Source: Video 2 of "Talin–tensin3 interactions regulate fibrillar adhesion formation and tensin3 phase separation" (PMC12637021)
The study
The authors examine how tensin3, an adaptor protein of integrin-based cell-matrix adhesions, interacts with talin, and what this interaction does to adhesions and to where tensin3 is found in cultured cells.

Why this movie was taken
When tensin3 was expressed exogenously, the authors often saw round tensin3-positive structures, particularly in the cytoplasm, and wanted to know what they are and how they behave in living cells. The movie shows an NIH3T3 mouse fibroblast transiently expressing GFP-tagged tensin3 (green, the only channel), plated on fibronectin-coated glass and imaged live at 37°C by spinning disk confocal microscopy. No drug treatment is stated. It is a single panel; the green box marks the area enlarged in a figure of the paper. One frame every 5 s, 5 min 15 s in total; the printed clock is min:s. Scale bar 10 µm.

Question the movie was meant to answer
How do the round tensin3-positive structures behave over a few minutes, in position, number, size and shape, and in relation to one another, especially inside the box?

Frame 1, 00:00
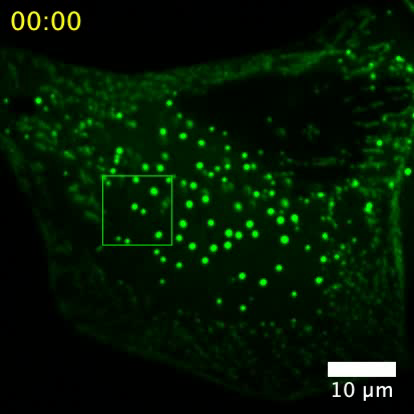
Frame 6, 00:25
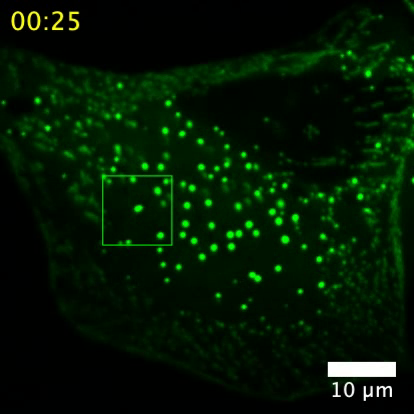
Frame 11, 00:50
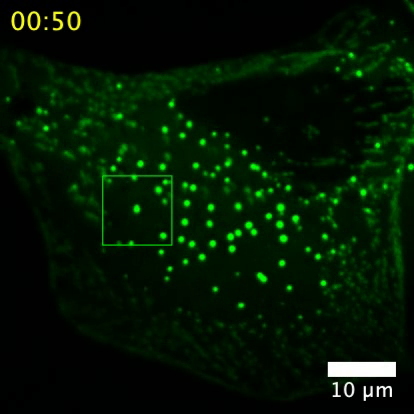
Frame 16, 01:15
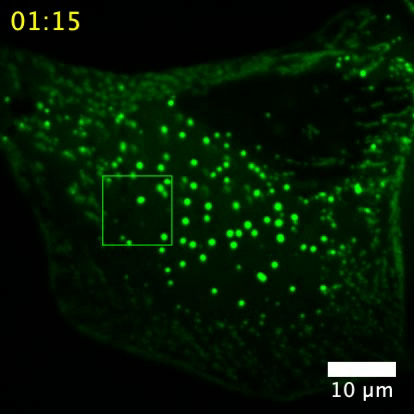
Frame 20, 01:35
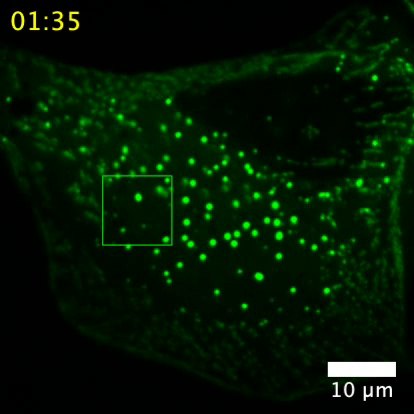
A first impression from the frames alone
Two tensin3 bodies stay companions for most or all of the movie, turn around each other and touch repeatedly, without rounding into one. Seen: traced back through the contact sheets, what looks like this same pair is already about 1.4 µm apart in the first frames. It stays within roughly 1.5 µm, its axis turns from nearly level to steep, and it touches and re-lengthens several times (joined-looking at 03:20, apart at 03:45, joined at 04:10, two lobes near 04:55). It is still oblong at the end, whereas other joined pairs round in about a minute. Known: liquid droplets of the same composition that really touch should fuse. Inference: the pair may be tethered, for example by a filament or membrane, or have a surface layer that resists merging, or differ in composition. Overlap at different heights or a shared cytoplasmic cage could also explain it. The notes treated these as separate encounters, so lifelong pairing was not considered.

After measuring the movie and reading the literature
Two droplets touch repeatedly, perhaps at different heights
One unequal pair of tensin3 droplets in one cell stays together for the whole five-minute film and overlaps and separates more than once, but the smaller one blurs and dims as they overlap, so they may be passing at different heights in a crowded cytoplasm rather than touching and refusing to merge.

Untested first: with one focal plane, one saturated channel and one cell, neither true contact nor a tether can be proved.

The first reader described a bright tensin3 body with a dimmer companion beside the box. I first followed the wrong pair; the reader's times fit another one, near the box's upper right corner. For that one pair the description holds. The bodies start 1.48 um apart, never exceed 1.70 um, and are within 1.5 um in 58 of 64 frames. Their axis turns from nearly level to steep. They overlap at frame 41 and re-lengthen by frames 47-49, and again overlap at frames 52-56 and re-lengthen by frame 60. Neither of the two fusions tracked with the same fit re-lengthens like this.

'Still oblong at the end' means little. The pair compacts at frame 61 and only four frames remain, while genuine fusions here stay oblong for 50-95 s. It may have just fused.

Did they touch before? The companion's focus argues for caution. As the bodies close in during frames 36-60, it becomes wider (rho -0.72) and dimmer (rho +0.48); a simulated overlap gives no such bias. Earlier, its brightness fell and recovered about twofold while its saturated partner stayed steady. The simplest reading is that the companion moves up and down and sometimes lies partly above or below its partner. Against this, brightness did not follow separation in frames 1-39, and non-Gaussian shapes could mimic part of the width trend.

Is staying together unusual? Sixteen of 741 central pairs stay within 3 um all movie, and one other pair stays within 1.70 um for all 64 frames. Nearby bodies generally share slow motion. Another pair kept company for almost three minutes and then fused. On the other side, this pair's step correlation would rank 2nd of 13, and 7-12% of surrogates stay as close. That is mild evidence for extra coupling in a pair chosen afterwards. Three other pairs also came close and parted, and three fusions were seen; neither count is exhaustive.

I favour shared confinement in a crowded cytoplasm plus overlap at different heights. This is the reader's alternative; its preferred tether or resistant surface remains possible.

The paper reports fusion on contact and shows only the box pair; spheres at two heights appear in Fig. S4A. The nearest paper opened shows crowding and confinement hindering coalescence of synthetic droplets in cells. What is left is a description of individual tensin3 pairs in one cell: a minor new case of a known kind.

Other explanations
1. Surface layer, gel-like ageing or different composition resisting merger (about 13%). For: about 20 near-contact frames (40-60) with two re-lengthenings, which neither tracked fusion shows. Against: blur and dimming with overlap; other bodies in this cell fuse (3 seen: box, small body at frame 44, 177/195). Composition is untestable in one saturated channel.
2. Tether or common filament (about 10%). For: never above 1.70 um, step correlation 2nd of 13. Against: relative MSD at 5 s 0.041 um2 is inside the range of ordinary close pairs (0.028-0.120), and 7-12% of surrogates do as well.
3. Fusion simply not yet complete (may hold together with the best explanation; about 45% that frame 61 is fusion). For: compact 0.55 um, aspect 1.3-1.4 as in the early fused box pair. Against: the pair looked the same at frames 52-56 and then re-lengthened.
4. Partner exchange or noise (<5%): frame-by-frame images and fits follow two bodies to frame 60.

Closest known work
PMC10541124 (passages read), nearest: synthetic droplets in yeast and mammalian cells; crowding and confinement hinder coalescence and actomyosin motion relieves it. Same: confined cytoplasmic droplets remaining apart though fusion is favoured. Differs: synthetic protein, ensemble statistics. Left as new: individual tensin3 pairs that overlap and part, described in one cell.
PMC8988007 (passages read): telomere condensates rarely coalesce because of tethering and anomalous diffusion, yet merge when brought together; nuclear.
PMC8613291 (passages read): simulated nucleoli, chromatin makes a two-droplet state long-lived.
PMC13396368 (passages read): tensin1 condensates fuse and also split. PMC12201949 (passages read): p130Cas droplets coalesce in NIH3T3. No non-fusing pair in the passages read.
PMC11788481 (abstract only): kinetic arrest of coalescence by slow stickers, in simulation. PMC7779554 opened, passages not relevant.

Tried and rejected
Wrong pair first: 183/197 (0.84-2.53 um) is kept only as a comparison. There, surrogates that keep local correlation gave 5.8% as close, and 1.2% when overlap was forbidden, so it too is somewhat closer than its null; its own steps rotated independently gave 0.7% for the median. Small body near frames 31-44: fuses, so not the reader's pair. Rejected: bleaching (reversible dimming), drift. Not run because impossible: z position, tether markers, composition. The 4 partings and 3 fusions were not an exhaustive count and give no rate.

